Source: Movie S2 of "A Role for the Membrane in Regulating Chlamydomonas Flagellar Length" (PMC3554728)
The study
The author asks what part the flagellar membrane, and its supply through the secretory pathway, plays in the growth and maintenance of flagella in the green alga Chlamydomonas reinhardtii. One approach is to treat cells with brefeldin A (BFA), a drug used to disrupt the Golgi and the secretory pathway, and to measure flagellar length.

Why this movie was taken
Most lengths were measured on fixed, randomly sampled cells, so individual living cells were also followed over time. These are pf16 mutant cells, whose flagella are paralyzed, which minimizes movement during recording. They began with full-length flagella and were placed on a slide in medium with 18 µM BFA in 2.5% agar. Companion movies show cells with no drug, 36 µM and 54 µM BFA. Phase contrast, low illumination, no fluorescent marker; a single panel with several cells. One image per minute for 120 min (120 frames). No clock or scale bar is seen in the frames supplied.

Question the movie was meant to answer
What, if anything, happens to the flagella of individual cells during two hours in 18 µM BFA, in length and in attachment to the cell?

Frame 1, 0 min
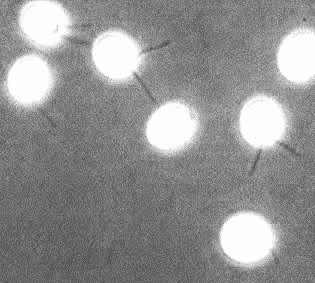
Each Chlamydomonas cell normally carries two flagella, microtubule axonemes wrapped in their own membrane and anchored to basal bodies at the cell's anterior end. In this pf16 mutant, a defect in a central-pair protein paralyzes the flagella but still lets them assemble. Other work shows that a full-length flagellum is not static: tubulin and other proteins turn over at its tip, intraflagellar transport carries cargo in and out, and length reflects a balance of assembly and disassembly. Membrane proteins and lipid are also replaced, at least partly from the Golgi. BFA should disturb that supply, so the cells test whether an already built flagellum still depends on it. Gradual shortening with the base attached would suggest resorption; abrupt loss of a whole flagellum would suggest severing near its base.

At the start, the flagella are extended and fairly straight. Three cells each show a pair diverging from one end, another shows part of one flagellum, and the remaining cells show none clearly, perhaps because theirs lie out of focus. The visible lengths, somewhat shorter than a cell body, are minimum estimates, since the phase halo hides the bases. No drug response can be judged yet; this frame is the baseline.

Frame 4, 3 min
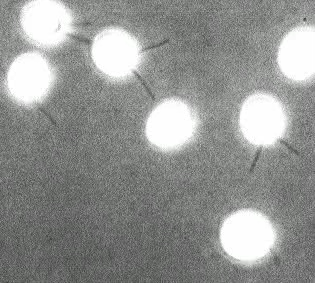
The cells are holding their flagella steady over the first three minutes. The three visible pairs keep their length, angle and attachment, so there is no sign of severing or of measurable shortening. The single flagellum on a fourth cell can now be traced closer to the cell body without its tip having advanced, which fits a small change in focus better than growth.

This stability does not show that the flagella can do without Golgi supply. BFA may still be entering the cells, and membrane already in the flagella or in post-Golgi pools could probably sustain them for a while. In other work on Chlamydomonas, even when intraflagellar transport is switched off, full-length flagella shorten over hours, so a modest imbalance between assembly and disassembly would not be detectable yet. An immediate, synchronous shedding of flagella in these cells is what this interval argues against.

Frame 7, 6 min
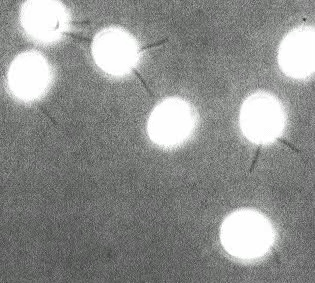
The cells still hold their flagella at close to starting length after six minutes in BFA, and none of the clearly visible ones has detached. The flagellum that points at a neighbouring cell ends about 5% closer to its own cell, while its shaft stays straight and the two cells keep the same distance apart. Its partner on the same cell is unchanged. So small a change on one side is better explained by slight tilt or focus than by one-sided disassembly; in a paralyzed pf16 axoneme any tilt would be passive, perhaps from the agar settling.

The isolated cell shows a faint, short process at its edge, possibly an out-of-focus flagellum, so cells without clear flagella should not be counted as bald.

Assembly and disassembly at the tips therefore appear nearly balanced so far. Whether existing membrane and protein stores are covering a reduced Golgi supply cannot yet be told.

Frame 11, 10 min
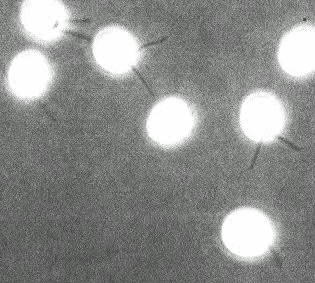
The cells are keeping their flagella attached and near starting length at ten minutes, so neither resorption nor severing is detectable. The flagellum facing a neighbouring cell ends at nearly its starting reach again. This supports the reading that its slight retreat at six minutes was tilt or focus, although the change is close to the limit of measurement.

The isolated cell's process became more distinct around eight minutes, then blurred again while staying in place, so it is probably a real flagellum drifting through focus. The single flagellum on the cell at the field's edge has faded along its whole visible length, which also fits a focus change better than shortening from the tip. On the cell with the downward-splayed pair, one flagellum looks slightly kinked near its end, but hardly above the noise; in a paralyzed axoneme a real kink would probably be passive bending.

Any effect of BFA on membrane supply has yet to show as a change in length.

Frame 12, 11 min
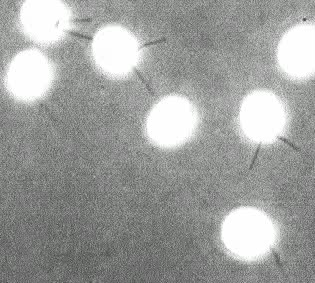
The cells keep every visible flagellum attached and near its starting length across this minute, so neither resorption nor severing has begun detectably. The isolated cell's process has sharpened again in the same place at its edge, which strengthens the view that it is a real flagellum drifting through focus.

On the cell with the downward-splayed pair, the flagellum that looked kinked now runs straight to about the same end point, and the faint continuation beyond it is no longer clear. The kink was therefore either a slight, reversible bend or the tip passing out of focus; it gives no evidence of damage to the axoneme. The neighbouring cell's upper flagellum looks marginally shorter, but the difference is within the frame-to-frame variation. Eleven minutes is probably too early for a slow imbalance in tip turnover to show, whatever BFA is doing at the Golgi.

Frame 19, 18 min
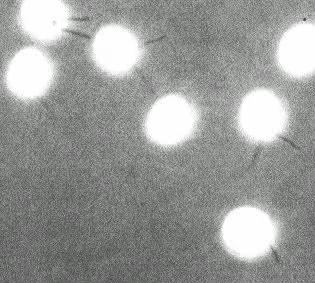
The cells hold most of their flagella near starting length at 18 minutes, but the isolated cell may already be resorbing one. Its flagellum, fully visible at 11 minutes, loses roughly a fifth of its visible length by 18, and its tip draws toward the cell while the shaft stays sharp and attached. Disassembly from the tip would look like this; a tilt could shorten the projection too, so one cell is not yet enough.

Two other flagella have become hard to follow. The one running from a cell toward its neighbour fades along its whole length from about 14 minutes and is barely traceable now, while its partner stays visible out to about the same tip position. The downward flagellum of the splayed pair also blurs from about 16 minutes as its partner stays distinct. Here no tip retreats ahead of a clear shaft and no flagellum comes free, so these are probably tilting out of focus.

The faint single flagellum near the first pair reappeared at 12 and 17 minutes after fading. On the other cells assembly and disassembly still look nearly balanced, whatever BFA is doing to Golgi supply.

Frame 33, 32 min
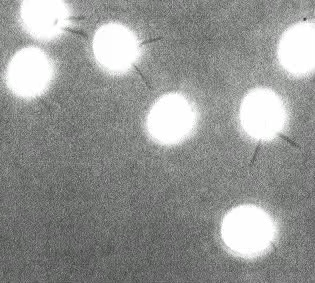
The cells have begun to resorb flagella, starting at different times on different cells. The isolated cell's flagellum keeps drawing in from the tip and is a short attached stub by 32 minutes; its steady retreat fits resorption better than a focus change or severing.

The two upper cells with pairs follow from about 22-26 minutes. The pair whose lower flagellum had touched its neighbour ends closer to its own cell by 32 minutes, the lower by about 15% and the upper by about a quarter, opening a gap although the two cells have not moved apart. The neighbour's upper flagellum loses about 17% and its lower one about 12%. That lower flagellum was pale at 25 minutes and sharp at 27, at close to its earlier reach, as was the downward one of the splayed pair, so their earlier fading was focus. The splayed pair shows no clear loss.

Sister flagella on a cell start within a few minutes of each other, while cells differ. A signal or limit set in the shared cell body would explain this, and loss of membrane or protein supply under BFA is one candidate. Existing stores lasting longer in some cells than in others is a guess.

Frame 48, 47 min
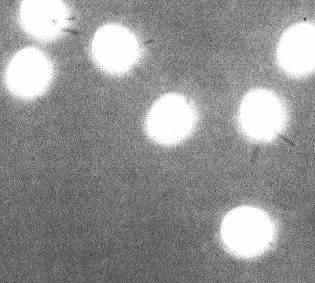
The cells are now shortening all their traceable flagella, with the shafts still attached, which fits resorption rather than severing. The splayed pair joins in from about 34 minutes: one tip creeps steadily toward its cell, losing about a quarter to a third of its visible length by 47 minutes while staying sharp, and the downward partner loses about a fifth.

The cells that started earlier are further along. On the cell whose lower flagellum had touched its neighbour, the lower one is down to about half and the upper to about a quarter of its starting visible length. Both of the neighbour's flagella have lost about half; the lower faded at 40 minutes and returned at 42-44 with its tip well back along the same line, so it is shortening as well as drifting through focus. The isolated cell's stub reaches the edge of the halo by about 45 minutes, and the single flagellum near the first pair can no longer be followed.

The tips retreat at roughly 2% of starting visible length per minute. Net disassembly is outpacing tip assembly, perhaps because BFA limits the supply of membrane or proteins that turnover requires. Stress from confinement in agar could also contribute, so the no-drug movie is the essential comparison.

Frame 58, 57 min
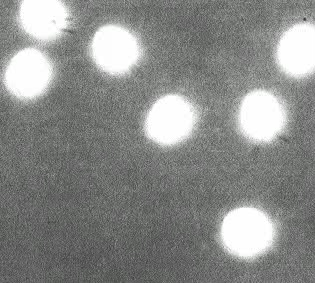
The cells keep resorbing their flagella, and both members of the splayed pair are now clearly retreating together. Each tip moves toward the cell while the remaining shaft keeps its angle and its place at the cell edge. Of the length visible at 47 minutes, the sharper flagellum has lost about a third by 57 and the downward one about a fifth. The cell whose lower flagellum had touched its neighbour has lost about a quarter more of the lower one, and its upper one is barely a stub. This is what disassembly from the tip predicts; severing would remove a shaft at full length.

The neighbour's upper flagellum, already less than half its starting length, draws in further and is lost in the halo from about 55 minutes. Its lower one persists as a faint, shorter shaft. A final detachment of the upper stub cannot be excluded.

In other work, flagella begin to shorten at once when intraflagellar transport is switched off [PMC7017341]. The lag before shortening here suggests that BFA did not simply stop that transport; a slower loss of membrane or protein supply would fit better, but transport is not visible in this movie.

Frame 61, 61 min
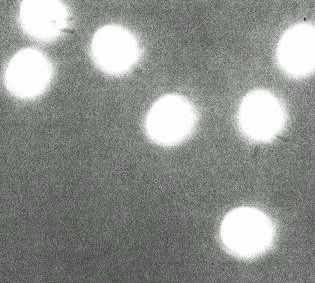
The cells keep their shortened flagella attached, and four minutes is too short to see clear further loss. On the splayed pair, the clearer stub becomes sharper and slightly longer-looking at 59 minutes, then is fainter but still in place at 61. Its downward partner remains a faint trace. The apparent gain is no larger than the changes in focus, so it is not evidence of regrowth.

The cell that had touched its neighbour also retains two short stubs, with the lower tip holding its position. The neighbour's lower flagellum is a faint stub in its old place, while its upper one stays hidden.

The persistent attached stubs still favour resorption over severing. At the pace of the preceding half hour, a tip would retreat by less than a tenth of its starting length in four minutes, about the size of the focus noise. The lack of visible progress therefore does not show that disassembly has paused.

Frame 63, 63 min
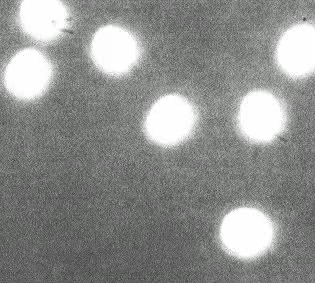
The cells hold their shortened flagella in place over these two minutes, with no measurable further resorption and no shaft seen to leave. On the splayed pair, the clearer stub keeps its angle and nearly its tip position. Its downward partner fades from a faint trace to almost nothing, but it was already near the limit of detection, so continued shortening cannot be told apart from weak contrast. The cell that had touched its neighbour still carries both stubs, the lower one ending close to where it did at 61 minutes.

Together with the preceding four minutes, the tips have moved at most slightly. The expected loss at the earlier pace is only about a tenth of starting length in that time, so neither a pause nor a new, shorter steady length under BFA can be inferred.

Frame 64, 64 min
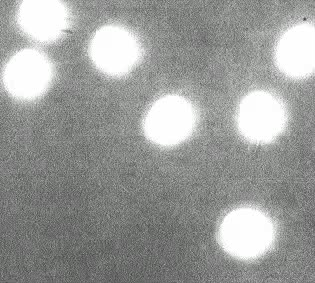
The cells show no flagellar change that can be separated from an imaging change in this minute: the whole field brightens, the halos around all the cells widen together and the thin structures lose contrast. On the splayed pair, the clearer stub disappears, while one or two short pale streaks appear at the underside of the cell, near where the downward partner was last traced. A flagellum slightly out of focus can reverse its contrast in phase, so the streaks may be that partner still attached, rather than new growth.

The cell that had touched its neighbour keeps its lower stub, fainter but in the same place; its upper one is lost in the halo.

Resorption at the earlier pace would hardly remove a whole stub in one minute. Severing could, but no free shaft is seen, so the stub's fate stays open until contrast returns. Gradual net disassembly under BFA, too little to see in a minute, remains the best reading.

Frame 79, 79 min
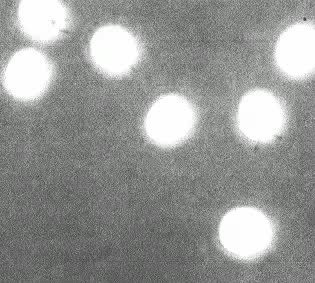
The cells still carry their flagella as short attached stubs, and these keep shortening from the tip. On the splayed pair, both stubs return by 67 minutes at their old attachment sites and are clear at 71. That confirms that the loss at 64 was an imaging change, and that the streaks were probably the downward flagellum. Both then dwindle, each losing about half of its remaining visible length by 79 minutes. The shrinkage continues the trend from before 64, so resorption probably never stopped.

The neighbour's lower stub is plain again from 67 to 77 minutes, shorter than before, with perhaps a trace of its upper one around 71. The cell it once touched still holds its lower stub at 79 minutes, a little over half as long as at 63.

With short stubs on three cells and no free shafts seen, net disassembly from the tip remains the best explanation. BFA is probably limiting membrane or protein supply for tip turnover, though confinement stress is not excluded.

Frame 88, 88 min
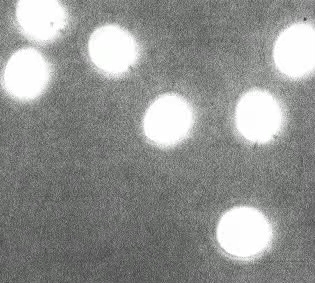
The cells still hold short flagellar remnants at their original attachment sites, and these go on shortening, more slowly than before. On the splayed pair, both specks persist at the cell edge, but each ends closer to the body at 88 minutes than at 79. The upper cell, whose flagellum once touched its neighbour, keeps its lower stub, slightly shorter and fainter. The tips now retreat at perhaps half their earlier speed or less, although each step is near the limit of detection.

The neighbour's lower stub, lost from view after 77 minutes, reappears at 85 as a short nub in its old place and remains at 88. It was therefore hidden by focus or halo rather than shed, and regrowth need not be invoked. No free shaft appears anywhere.

Flagella retained as stubs fit tip disassembly outpacing assembly, with the base intact. Slower loss in short flagella would be expected if assembly recovers as length falls, as in models where transport into the flagellum rises in shorter flagella [PMC7017341], but this movie does not show transport.

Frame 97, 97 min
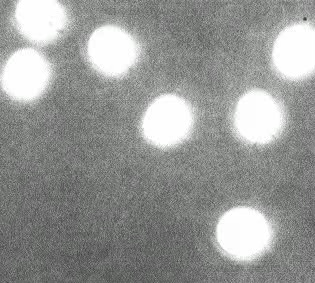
The cells still hold remnants of their flagella, which are shrinking slowly toward the halo. On the splayed pair, both stubs stay at the cell edge to 93 minutes, the downward one still a short spur. Both nearly vanish at 94 as the cell outlines soften, and by 97 only faint specks remain in the same places. Their persistence argues against severing at 94. The specks look smaller than at 88, which fits continued loss from the tip, though the wider halo could hide some length.

The upper cell's lower stub outlasts them: it becomes shorter and paler but is still traceable at 97. Its neighbour's nub fades in and out at the halo's edge in its old place. No free shaft appears.

There is no sign of regrowth, so under BFA these cells are not visibly restoring flagellar assembly. Continuing lack of Golgi-derived supply would explain that, but nothing in the movie reports Golgi state.

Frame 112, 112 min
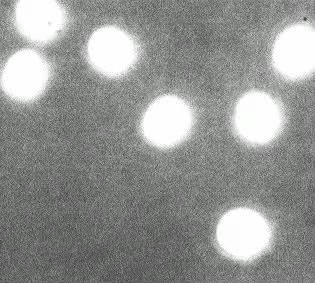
The cells are down to the last traces of their flagella, probably because slow resorption has brought them to the limit of detection. On the splayed pair, the two specks still present at 97 minutes weaken over the next few minutes and are not clearly seen from about 105 on, and the edge of that cell is smooth at 112. The upper cell keeps a pale notch where its lower stub was, dwindling but still discernible at 110-112 minutes. Its neighbour shows a tiny nub on and off, for example near 102 and 106.

The halo can hide a short flagellum, so these cells cannot be called bald, and severing of a tiny remnant cannot be excluded. No free shaft appears, however, and most of the length had already been lost by tip retreat while the bases stayed attached, so resorption remains the better explanation.

The cell bodies keep their size and arrangement, with no sign of lysis or division. With no regrowth visible, assembly has not recovered in BFA.

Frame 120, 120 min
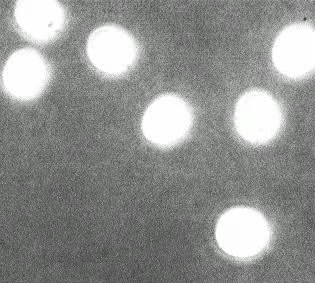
The cells end two hours in 18 µM BFA with at most the last remnants of flagella at the edge of the halo, and no flagellum regrows. As cell outlines sharpen slightly at 113 minutes, the upper neighbour's lower nub shows briefly as a small speck in its old place, then fades by about 117. The cell beside it keeps a slight roughness where its lower stub was, near the noise. A brief return of this kind is focus rather than growth. The intact, stationary cell bodies give no sign of lysis.

Over the whole movie, flagella began to shorten after about 12 minutes on the isolated cell, 22-26 on the upper pairs and 34 on the splayed pair, then drew in from the tip with their shafts attached, and no free shaft appeared. That is resorption rather than severing, although the loss of the final stubs was not resolved. The delay fits membrane or protein stores running down once Golgi supply falls, but this remains an inference: the movie shows no Golgi. In the companion no-drug movie the cells still carry extended flagella after two hours, so confinement and recording alone are unlikely to explain the near-complete loss.

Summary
Chlamydomonas cells hold flagellar length by balancing assembly and disassembly at the axoneme tip, while membrane and proteins are replaced partly through the Golgi. Paralyzed pf16 flagella let each tip be followed in 18 µM BFA. The cells first kept their visible flagella attached and near starting length; early apparent losses were mostly reversible focus changes. Shortening then began at different times: probably from about 12 minutes on the isolated cell, 22–26 on the two upper pairs and 34 on the splayed pair. Tips retreated at roughly 2% of starting visible length per minute while shafts kept their angle and attachment site. By 47 minutes the upper pairs had lost half or more, and the splayed pair a fifth to a third. The retreat was continuous but slowed as flagella became short: stubs lasted to 79–97 minutes, the splayed pair was untraceable from about 105, and only tiny remnants on the upper cells were seen after that. None regrew. Cell bodies looked intact, without division. BFA probably tipped the balance toward disassembly by limiting membrane or protein supply, but neither the Golgi nor flagellar cargo was visible.

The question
The movie largely answers the question. For three cells with pairs, and for the isolated cell's single flagellum, flagella shortened progressively while attached, which is resorption rather than shedding. The best evidence is the splayed pair: full visible length to about 34 minutes, shorter at 47 and 57, short stubs at 79, specks at 97, nothing traceable at 120. No free shaft was seen. In the companion no-drug movie the traceable flagella remain extended for two hours, although several look somewhat shorter as focus drifts, and the author's caption reports constant lengths. That makes a BFA effect likely. Still open: the halo hides the bases, so complete resorption is not shown; severing of a final stub cannot be excluded; and the movie does not show that the Golgi is the route.

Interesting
1. Cells differed in when shortening began, by about 20 minutes, while sister flagella on the same cell began within a few minutes of each other. This suggests control from the shared cell body, perhaps how long membrane or protein pools last. The lag is fairly sure for the pairs, less so for the isolated cell, where tilt could contribute; its cause is a guess. Tracking Golgi and flagellar membrane markers during BFA treatment, with and without cycloheximide, could test it.

2. Sister flagella shortened at similar but not equal rates. Shared cell-wide control with flagellum-specific turnover would fit. I am moderately sure of the shared loss, less of the difference, because tilt alters apparent length. Three-dimensional imaging of axoneme and membrane markers would test it.

3. Shortening slowed as flagella became short, and last traces on the upper cells outlasted the splayed pair although they had started earlier. Assembly might match disassembly better in short flagella, or short flagella might need less supply. Confidence is moderate for the slowing, low for its cause, given halo and focus. Imaging fluorescent tubulin and intraflagellar transport, then washing out BFA, would show whether stubs remain active and can regrow.

